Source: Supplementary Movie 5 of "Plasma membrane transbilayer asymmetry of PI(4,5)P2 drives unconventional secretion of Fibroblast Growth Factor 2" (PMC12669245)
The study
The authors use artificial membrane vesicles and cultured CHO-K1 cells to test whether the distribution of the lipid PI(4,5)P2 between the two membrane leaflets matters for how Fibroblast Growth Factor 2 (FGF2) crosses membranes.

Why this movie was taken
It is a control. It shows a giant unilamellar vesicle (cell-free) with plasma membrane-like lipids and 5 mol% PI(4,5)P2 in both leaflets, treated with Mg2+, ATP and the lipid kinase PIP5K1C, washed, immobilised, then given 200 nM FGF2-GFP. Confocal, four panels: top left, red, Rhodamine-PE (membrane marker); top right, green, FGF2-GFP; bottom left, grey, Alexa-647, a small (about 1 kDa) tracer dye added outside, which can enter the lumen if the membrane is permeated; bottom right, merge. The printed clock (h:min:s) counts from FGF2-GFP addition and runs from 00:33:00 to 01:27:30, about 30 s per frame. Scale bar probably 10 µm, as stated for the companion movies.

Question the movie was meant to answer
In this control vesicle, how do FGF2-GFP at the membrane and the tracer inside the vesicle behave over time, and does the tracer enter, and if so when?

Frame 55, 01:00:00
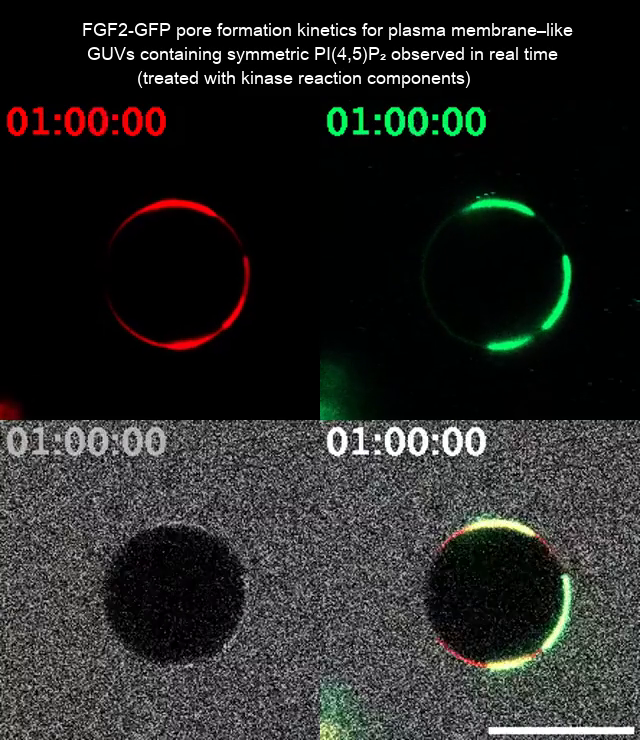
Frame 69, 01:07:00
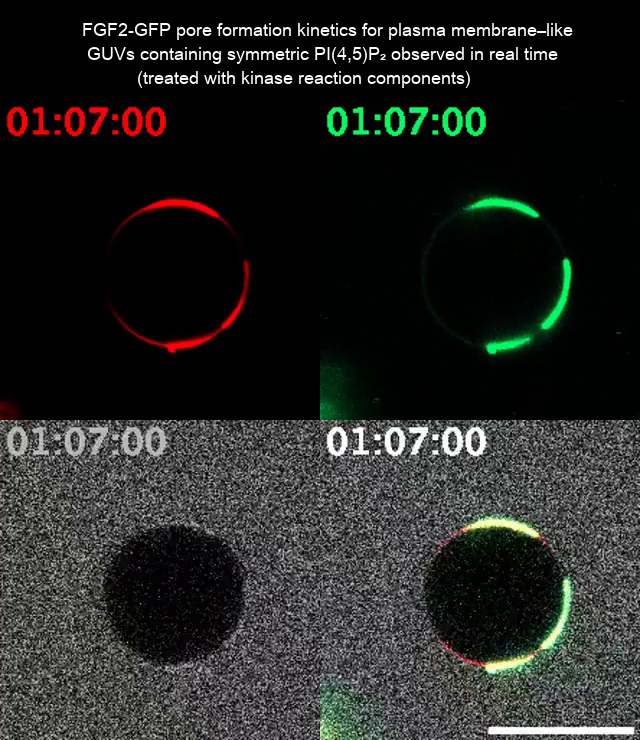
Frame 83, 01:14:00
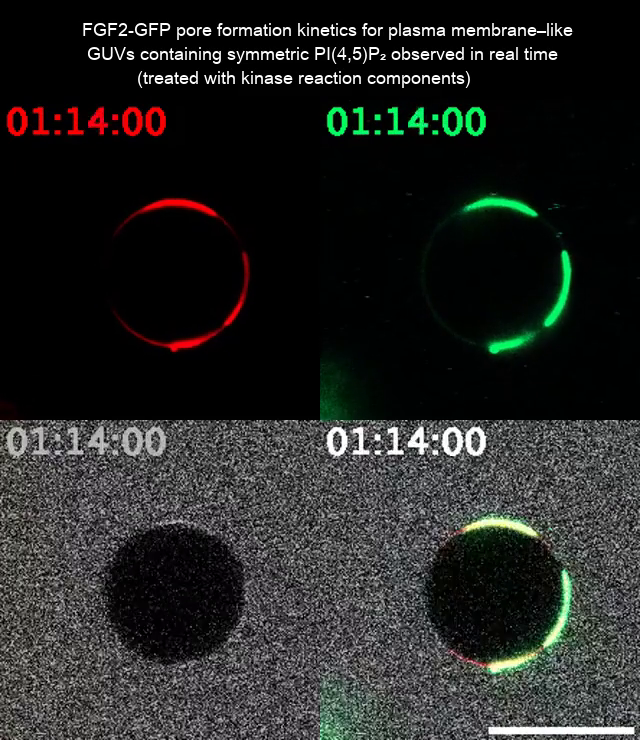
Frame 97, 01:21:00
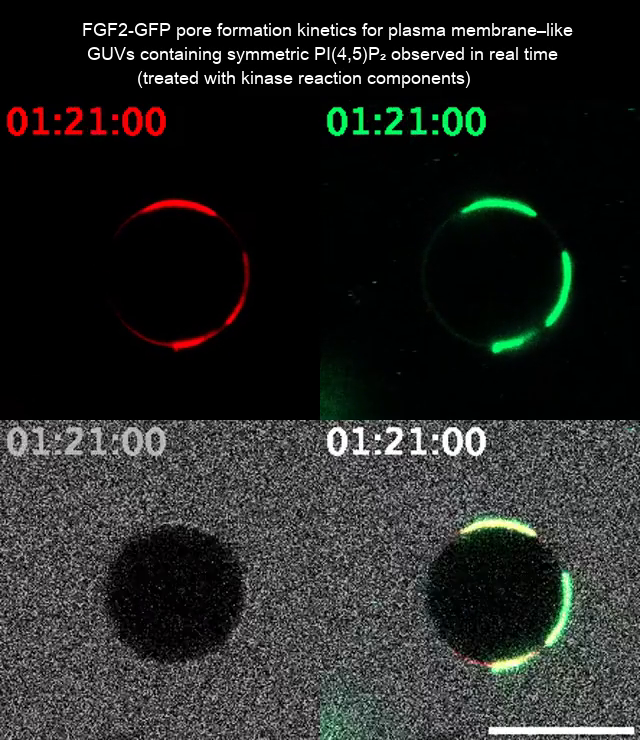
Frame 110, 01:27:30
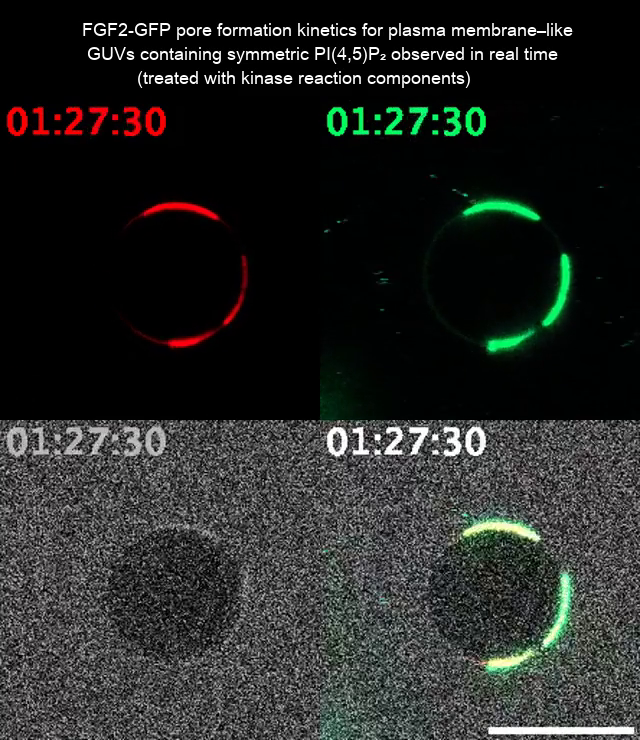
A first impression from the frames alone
After nearly 87 min as a tight barrier, the bilayer opens abruptly and the lumen more than half fills within a minute. The frames show a dark lumen at 01:25:30 and an evenly grey one at 01:27:30, with the surroundings unchanged. The notes measured baseline at 86:30, about 12% filling at 87:00 and about 56% at 87:30. FGF2-GFP patches had been dense throughout, so cluster presence is clearly not sufficient for opening. Inference: opening is a rare nucleation-like step followed by fast influx, not gradual accumulation of single small pores over the hour. Several small pores opening nearly together, or one larger defect, would fit. FGF2-independent late failure is not excluded. The behaviour fits slower opening in symmetric vesicles, but this is one vesicle.

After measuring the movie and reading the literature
Control vesicle stays sealed, then fills suddenly
One FGF2-coated artificial vesicle kept a small dye out until about 87 minutes and then became more than half full within a minute; the authors already report this opening and plot the same sudden shape for two other vesicles, and its cause was not tested here.

No test here shows what caused this opening. No vesicle without FGF2 was filmed for 90 min under the same light, and this is one vesicle. What follows separates what is seen from what is inferred.

Seen: the vesicle stayed sealed and then opened suddenly. For 53.5 min the dye inside stayed at about a tenth of the outside level with no measurable rise. Filling was 0% at 86:30, 12% at 87:00 and 57% at 87:30, while the outside dimmed by 2%. The grey reaches the centre evenly and patch thickness is unchanged, so this is dye entry, not a focus jump. FGF2-GFP patches were visible throughout, so in this vesicle visible patches alone did not open the membrane at once.

The authors already report it. Their text gives 1 h 27 min and Fig 4B prints the frame. The peer review file plots two more symmetric vesicles, flat and then rising almost vertically near 70 min. An earlier FGF2 study found vesicles that leak only after a 60-180 min lag, and large aggregates on vesicles that stayed intact.

Inferred: the first reader's rare random step is weakly supported. Opening times read from Fig 4C are bunched, 8 vesicles per condition. Compared with a flat spread from 20 to 120 min, so small a scatter occurs in 0.14% of trials for symmetric vesicles, far fewer for asymmetric, but 3.3% for this movie's own condition. Slow preparation followed by a fast last step fits better, unless selection of vesicles narrowed the spread.

Speed is not universal: 4 of 5 traces fill fast, 1 does not. Movie 4 went from empty to 73% in 30 s. Movie 3, a symmetric vesicle, took more than 15 min to reach 76%, with frames too sparse to exclude reopening. Simple diffusion estimates give one hole of about 18 nm radius, or about twenty 2 nm pores, here, and one or two 2 nm pores for Movie 3; they rest on assumed values. The 0.6 threshold may therefore date slow openings late.

Against a clean reading, the outline shrank 2.6% in radius as the lumen filled, in both membrane channels. Released tension or a slight focus shift would do that. Focus did raise the apparent ratio in Movie 4 at 35:00, though with a far larger radius change.

Failure unrelated to FGF2 stays possible; the paper's population controls make it less likely. Fast imaging of many vesicles, scoring onset and filling rate separately, with no-FGF2 vesicles under the same light, would decide. Overall: confirmed, already in the source, modest interest.

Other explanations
1. Late bilayer failure unrelated to FGF2, from light, tension or glass (about 20%). For: one vesicle, control missing, and a related FGF2 study saw 12-14% leakage without protein. Against: no-protein background is subtracted in Figs 4D and 5, PI(4)P vesicles do not open, and opening times depend on lipid condition.
2. Focus change or splice making the lumen grey (<3%). For: radius fell 2.6%, and Movie 4 shows that focus can raise the ratio. Against: size of the rise, even grey to the centre, unchanged patch thickness, no duplicate frames; Fig 4B prints the same grey lumen.
3. Slow accumulation of single long-lived small pores over the hour (<2% for this vesicle). One 2 nm-radius pore would fill the vesicle in roughly 10 min, which would show in the flat baseline. Movie 3's slow filling does suit that scale.
4. One larger defect (about 18 nm radius) or about twenty 2 nm-radius pores opening together: variants of the best explanation, not separable here. Assumes D = 400 square micrometres/s, 5 nm membrane, no hindrance, 10 micrometre scale bar.
5. Contact of an internal vesicle triggered opening (<2%). A red spot touches the rim in frame 109, but internal red spots appear in 40 of 110 frames.

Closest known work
Nearest: PMC12669245 (source, opened): same vesicle, opening time and abrupt shape. Left over: only the filling-rate comparison between movies and the small outline change, both unproven.
PMC10267887 (opened): FGF2-GFP on giant vesicles; some become leaky after a lag of 60-180 min, large aggregates occur on vesicles that stay intact, and leaky vesicles almost never reseal. Same delay and same 'clusters are not enough' point; measured at separate times, not through opening.
PMC5601999 (opened): same 0.6 criterion; 33-41% of vesicles permeable after 180 min; fourfold higher surface FGF2 on vesicles with pores, which argues that amount of FGF2 still matters. End-point only.
PMC9457685 (opened): perfringolysin O on single liposomes; lag then single-step dye loss, separate nucleation and insertion steps. Same logic, different protein.
PMC9040846, PMC8188222 (abstracts only): giant-vesicle rupture and pores under tension.

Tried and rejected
Slow leak before opening: none found. Focus or splice as the cause of the grey lumen: rejected for the 57% point. Local entry beside a patch: no clear directional gradient in sectors at 30 s sampling. FGF2-GFP entering the lumen: 2.4 to 2.9 over frames 107-110, but frame 106 already read 2.8, so inconclusive. Loss of patches at opening: not seen. Contraction as a general sign: Movie 3 radius 93.5, 91.8, 90.7, then 92.2; Movie 4 75.2 to 74.7, within scatter; inconclusive. The region used for Movies 3 and 4 in a check was off-centre and was replaced by tracked regions; the noisy circle fit in a check was replaced in a check.

